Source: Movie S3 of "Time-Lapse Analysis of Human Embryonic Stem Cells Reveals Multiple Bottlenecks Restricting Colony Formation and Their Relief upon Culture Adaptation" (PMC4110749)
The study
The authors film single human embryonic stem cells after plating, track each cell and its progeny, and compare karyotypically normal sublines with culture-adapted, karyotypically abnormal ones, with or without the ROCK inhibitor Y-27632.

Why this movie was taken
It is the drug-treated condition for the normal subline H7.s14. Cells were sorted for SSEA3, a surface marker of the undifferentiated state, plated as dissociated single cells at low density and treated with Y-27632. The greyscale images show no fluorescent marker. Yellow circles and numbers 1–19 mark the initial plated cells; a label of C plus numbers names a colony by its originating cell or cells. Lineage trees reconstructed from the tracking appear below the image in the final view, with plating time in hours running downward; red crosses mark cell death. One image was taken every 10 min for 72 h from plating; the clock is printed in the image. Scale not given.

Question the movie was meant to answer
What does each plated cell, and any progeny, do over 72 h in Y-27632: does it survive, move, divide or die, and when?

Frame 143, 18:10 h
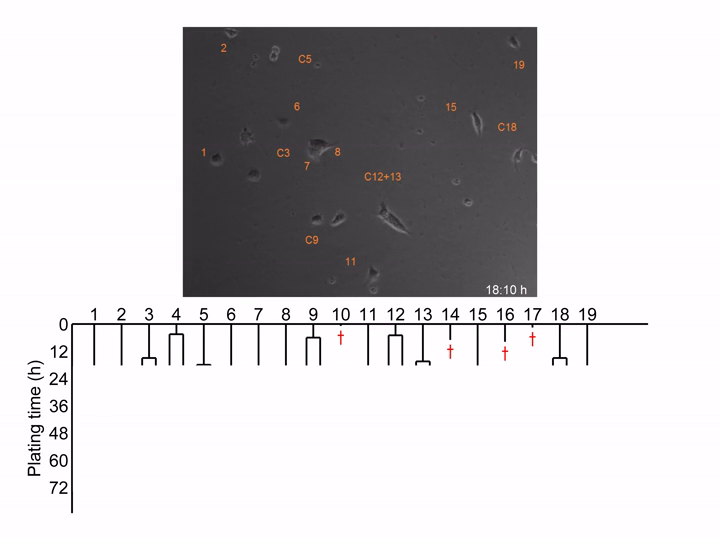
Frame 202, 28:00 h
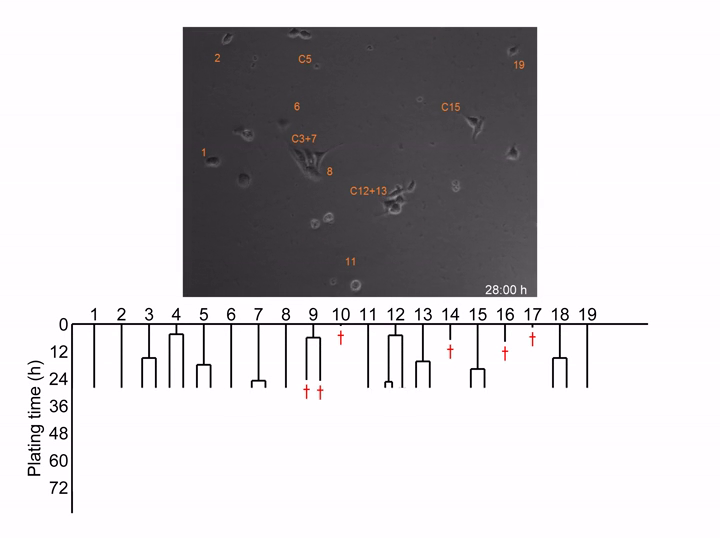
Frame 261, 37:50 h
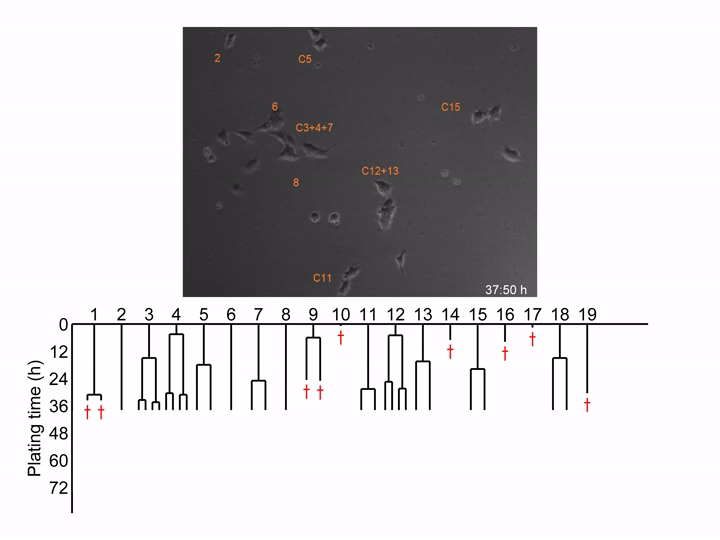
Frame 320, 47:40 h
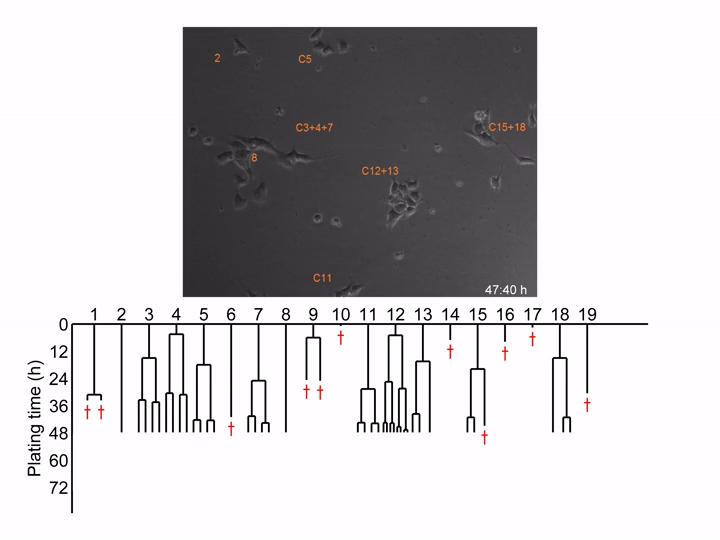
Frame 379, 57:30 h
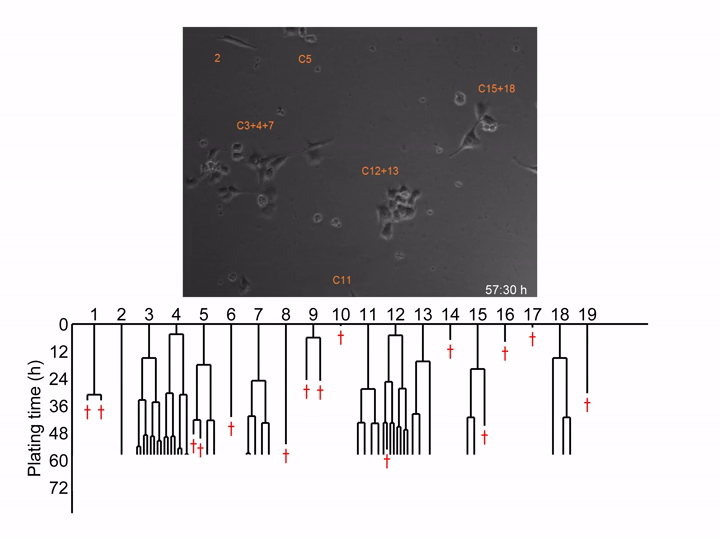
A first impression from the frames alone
Every founder lineage that joined a named mixed-founder colony survived; three of the four dividing lines that stayed alone died out. Seen: lines 3, 4, 7, 12, 13, 15 and 18 joined labelled multi-founder colonies and all have living members at 72 h. Of the dividing lines that stayed single-founder, 1, 5 and 9 went extinct and only 11 persists. Contact with sisters did not protect 9. Inference: contact with unrelated cells may add survival signals beyond ROCK inhibition, or healthier cells may simply move and meet more. Two cautions apply: a line must live and divide to earn a joint label (immortal-time bias), and undivided founders 6 and 8 died although they lay beside C3+4+7.

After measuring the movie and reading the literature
Mixed stem-cell colonies survive, but labels mislead
In one film of drug-treated human embryonic stem cells, all seven founders named in mixed colonies left living descendants and three of four dividing loners did not, but the names leave out two founders that touched neighbours, never divided and died, so this one field cannot show that touching saved the others.

What cannot be tested comes first: this is one field of normal cells in Y-27632, with three mixed colonies and no second film of the same condition. No test here can show that contact caused survival.

Human embryonic stem cells die readily when separated. The first reader noticed that 7 of 7 founder lines named in mixed colonies persisted to 72 h, against 1 of 4 dividing loners. The tree bears this out, and the paper's Fig. S1B draws the same tree.

The comparison is weaker than it looks, because the joint name is not a record of contact. Founders 12 and 13 touch from the first frames, yet become 'C12+13' only when 13 divides at about 16 h. Founder 7 touches its neighbours by about 9 h, but 'C3+7' waits until 7 divides near 25 h. Founder 8 touches 7 by about 10 h and appears to stay with the group for much of the next 40 h; it never divides, is never added to the name, and dies. Founder 6 is reached at about 36 h and dies soon after. Lines 15 and 18 had already lived and divided for about 45 h before meeting. The surviving loner, 11, is out of view for part of the film, and 5 hugs the top edge, so their isolation is uncertain.

Scored by visible contact an association remains, and this counts against a pure artefact: 7 of 9 contacted founders leave descendants against 1 of 10 others (7 of 11 against 1 of 8 if the pair 16/17 counts). Landmark comparisons all lean towards contact but range from p=0.029 at 6 h, through 0.12 at 12-24 h and 1.0 at 36-40 h, to 0.067 at 56 h. By colony the label contrast gives p=0.14. Adapted cells show 6/6 joined against 4/5 solitary with drug, and 2/2 against 5/8 without. In untreated normal cells, line 2 died out despite touching founder 1.

My reading, inferred, is selection on top of a plausible real benefit. The paper itself concludes, from replicated high-density experiments without drug, that direct contact promotes survival and division of normal cells, including with non-sisters. Phadnis and colleagues linked neighbours to survival and colony formation. Only the lineage-level effect of unrelated contact under continuous drug seems untested. The lesson is a caution: in this movie, colony names should not be used as a measure of contact.

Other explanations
1. Contact gives real survival signals in Y-27632 (about 25% as main cause): FOR fewer line extinctions after contact (0.12 v 0.39/day), 6 h landmark p=0.029, paper's contact result. AGAINST contacted 6 and 8 die, 4 satellite lives, deaths occur within C12+13 and C15+18, only three mixed colonies.
2. Robust, motile founders both meet and survive (part of the leading reading, not separable): FOR source says low-density colony formers are superdiffusive without extra contacts. AGAINST 12/13 and 3/4 touched at plating, so needed no motility. Motility not measured here.
3. Local density or field position (about 10%): FOR 5 lies at the edge, 2 and 19 start near it, joined founders start near others. AGAINST 6, 8 and 9 are interior and die.
4. Tracking error (about 5%): possible in the clump and for line 11 off-field; unlikely to reverse the count.

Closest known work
Nearest: PMC4110749 (source, opened): contacted normal cells divide more than isolated ones in the same culture; differs in no drug, 10,600 cells/cm2, and founder division rather than lineage extinction. PMC4585647 (Phadnis 2015, opened at passages): survival and mitosis correlate with initial neighbours; three or more cells associating and giving granddaughters within 24 h form a colony; failure to divide or leaving predicts failure. Same relation; no founder-lineage extinction by unrelated contact in passages read. PMC5428844 (passages): movement of singles and pairs; notes multi-founder clones. PMC6814789 (passages): colony merging and density, not survival after merging. PMC10873380 (abstract only): Y-27632 helps at high density but single cells die at clonal density. Left as new: only the untested lineage-level effect of unrelated contact under continuous drug.

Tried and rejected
Fisher by label (p=0.024) rejected as the deciding test: founders in a colony are not independent and the label follows division. Landmarks and line-hours used instead; contact times were read by eye, with 3/4 entered at 4 h though they touch at plating, which does not change landmarks from 6 h. Landmarks restricted to dividing lines gave p=0.18-0.44 but condition on the future. A check was a wrong crop, repeated as a check. Contact segmentation, motility and blinded scoring were not done. Search for Li et al. 2010 did not return it.

